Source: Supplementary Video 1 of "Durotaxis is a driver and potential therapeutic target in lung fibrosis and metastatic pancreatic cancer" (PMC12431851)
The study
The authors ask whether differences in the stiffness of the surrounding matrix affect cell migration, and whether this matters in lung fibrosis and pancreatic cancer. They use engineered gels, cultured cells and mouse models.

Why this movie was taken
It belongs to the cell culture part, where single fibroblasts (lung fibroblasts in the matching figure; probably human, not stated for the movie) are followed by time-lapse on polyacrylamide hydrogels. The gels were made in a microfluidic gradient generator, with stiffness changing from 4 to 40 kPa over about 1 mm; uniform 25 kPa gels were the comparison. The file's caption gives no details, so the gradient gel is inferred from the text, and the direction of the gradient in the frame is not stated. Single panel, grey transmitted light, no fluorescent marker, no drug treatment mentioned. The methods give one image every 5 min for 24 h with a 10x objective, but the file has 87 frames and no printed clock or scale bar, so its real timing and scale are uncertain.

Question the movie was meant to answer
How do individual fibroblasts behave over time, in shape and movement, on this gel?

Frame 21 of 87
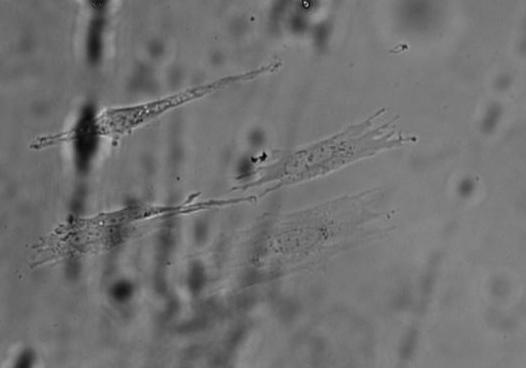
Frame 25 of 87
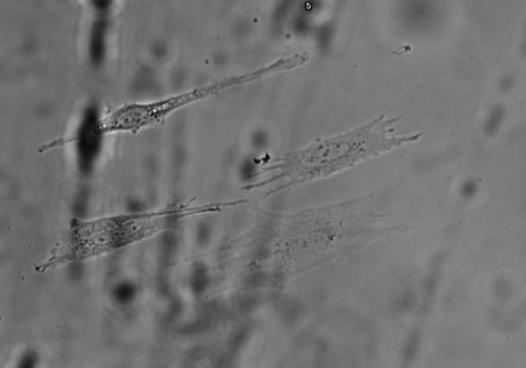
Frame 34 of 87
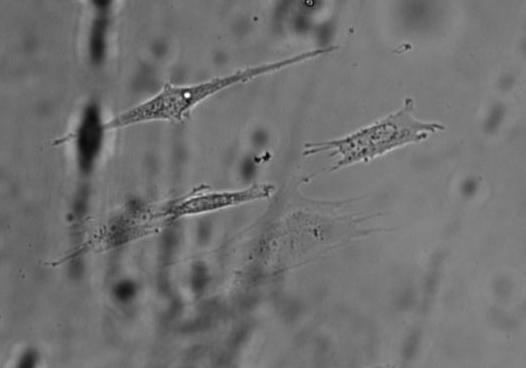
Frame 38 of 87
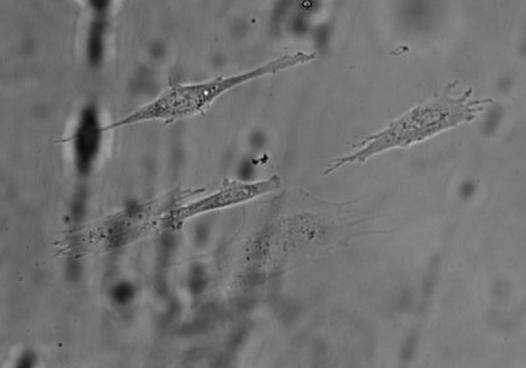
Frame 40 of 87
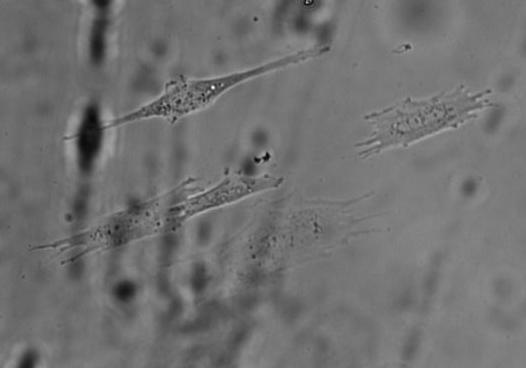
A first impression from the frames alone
Later cells appear to re-use the exact lanes of earlier cells. Seen: by eye on the contact sheets, the rear daughter at frame 87 nearly superimposes in position, axis and outline on its front sister at about frame 60. The flat cell's nucleus at frame 87 lies almost where the leader's nucleus lay around frames 23-28, on nearly the same line. Known: migrating fibroblasts can leave matrix and membrane residues, and some cells follow such footprints. Inference: the shared heading may partly be trail-following, a memory written on the gel by the first cells, rather than each cell reading stiffness independently. Simple alternatives are a fixed gel texture, or adjacent starting points combined with a common axis. If trails matter, cells are not independent samples in a durotaxis analysis.

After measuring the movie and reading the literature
Later fibroblasts retrace earlier cells' lanes; cause unproven
In one movie, one of two dividing-cell sisters turned round and followed the other's path to within about a pixel, and a second cell ended where an earlier one had been, but straight movement along one shared axis from in-line starting points predicts both overlaps, so the movie cannot show that the path itself guided the later cells.

The tests that would decide trail-following (a membrane or matrix label, gel with earlier cells removed, shifted-track nulls over many fields) cannot be run on this single movie. Two that could be run came out against it: the later cell does not copy the earlier cell's small bends, and a straight line through its own course at frames 72-78 already predicts where it ends, within 0.7 px.

The overlap itself is real, in 2 of 2 named pairs, one measured and one read by eye. After jitter removal, the upper mother divides and splits at frames 55-56. One sister moves up and right. The other moves down and left, turns at frames 70-71 and travels up the same path; its midline lies 0.55 px on average from the sister's over almost 200 px, 0.88 px rms, with a segmented width of about 24 px. In the lower pair, the follower's nucleus at frames 86-87 is about 2 px from where the leader's was at frames 23-25. A third, thin cell entered the leader's lane and stalled.

Why do they overlap? Both sisters go nearly straight, with headings 0.6 degrees apart, starting on their mother's axis; the follower starts behind the leader in the same strip. The front sister and the leader hold the same line on gel not visited earlier in the movie. A shared axis with in-line starts is therefore enough. What sets the axis is untested; visible gel texture does not run along it.

What still leaves room for a trail? The match is somewhat tighter than the 3.8 px expected from 1 degree of scatter, and the returning sister's early course already lay in its mother's lane. Dark specks also collect on the upper lane: 1.4 per frame at frames 66-70 and 2.4 at 71-75, none in strips 20 px or more away and none on the lane before any visit. But they are almost absent just after the first sister leaves, appear several frames later, and some move; my detector sees only dark specks. They may be beading remains of a retraction fibre, which is inference.

The source paper uses the video to illustrate directional migration; in the text and figures opened (Figs 2 and 3, Extended Data Figs 2-4) I found no test of trails or of cell independence. Fibroblast tracks that guide cancer cells, including work on rigidity gradients, are published (PMC10431708). What is left as new is one measured case of a sister retracing a lane. The useful remainder is a caution: sisters and in-line neighbours should not be assumed to be independent tracks.

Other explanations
1. Trail-following on residue or deposited matrix (about 12% as a real contributor). For: specks confined to the upper lane and absent before visits; sub-pixel match; precedents. Against: specks appear late and move, so may not be an anchored trail; bends not copied; the straight null fits; the third cell stalled; only one convincing speck in the leader's lane. No marker of composition.

2. Fixed gel texture or anisotropy along about 19 degrees as the cause of the axis (about 25%, overlaps with the best explanation). For: the rear sister moves both down and up one axis, and headings here are much narrower than the fan in Fig. 2j. Against: visible texture runs mainly at about 60-80 degrees with no consistent excess near 20.

3. Inherited axis or a fine tether between sisters (about 15%, overlaps with 1). For: specks drift towards the front sister. Against: no continuous fibre resolved at f60-72.

4. Drift or splicing (under 3%): jitter corrected; large one-frame steps at f55-56, f70-71 and f83-84 leave timing uncertain, not lane position.

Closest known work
PMC10431708 (opened, passages) is nearest: fibroblasts leave membrane tubules on the substrate, more on stiff than soft gel, and cancer cells, which do not durotax, follow these tracks; fibroblasts durotax on a rigidity gradient. Same: fibroblasts, gradient, residue, later cell on the earlier path. Different: labelled and manipulated tracks with cancer-cell followers; here a fibroblast follows its own sister, without label or control. What is left as new is one measured case.

PMC8257581 (opened, passages): epithelial cells on fibronectin lines reverse and run back within visited ground because of footprints. Same: reversal and retracing. Different: self-trails, imposed patterns, no gradient.

Not opened, search openings only: PMC10198726 (neural crest leaders remodel fibronectin for trailing cells), PMC9091308 (trails of breast cancer cells), PMC10709656 (contact guidance of fibroblasts, relevant to rival 2).

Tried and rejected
Tests the trail claim needs. Cannot be run here: membrane or fibronectin label, gel with earlier cells removed, shifted-track nulls over many fields. Run and against: shared bends (0.21, -0.32); straight extrapolation of the rear sister's own course (within 0.7 px from f72-78; the first five points alone miss by 8.6 px); specks present promptly after the first sister leaves (0.25 per frame at f62-65). Run and for: specks confined to the lane and absent before visits, with poor detector sensitivity.

Also: visible aligned gel texture, no consistent peak near 20 degrees. Texture variance on and off lane, unusable because of static blobs. My first speck average (2.29 per frame) included the rear cell itself and is replaced. Flat cells were not segmented because they overlap a spread neighbour.

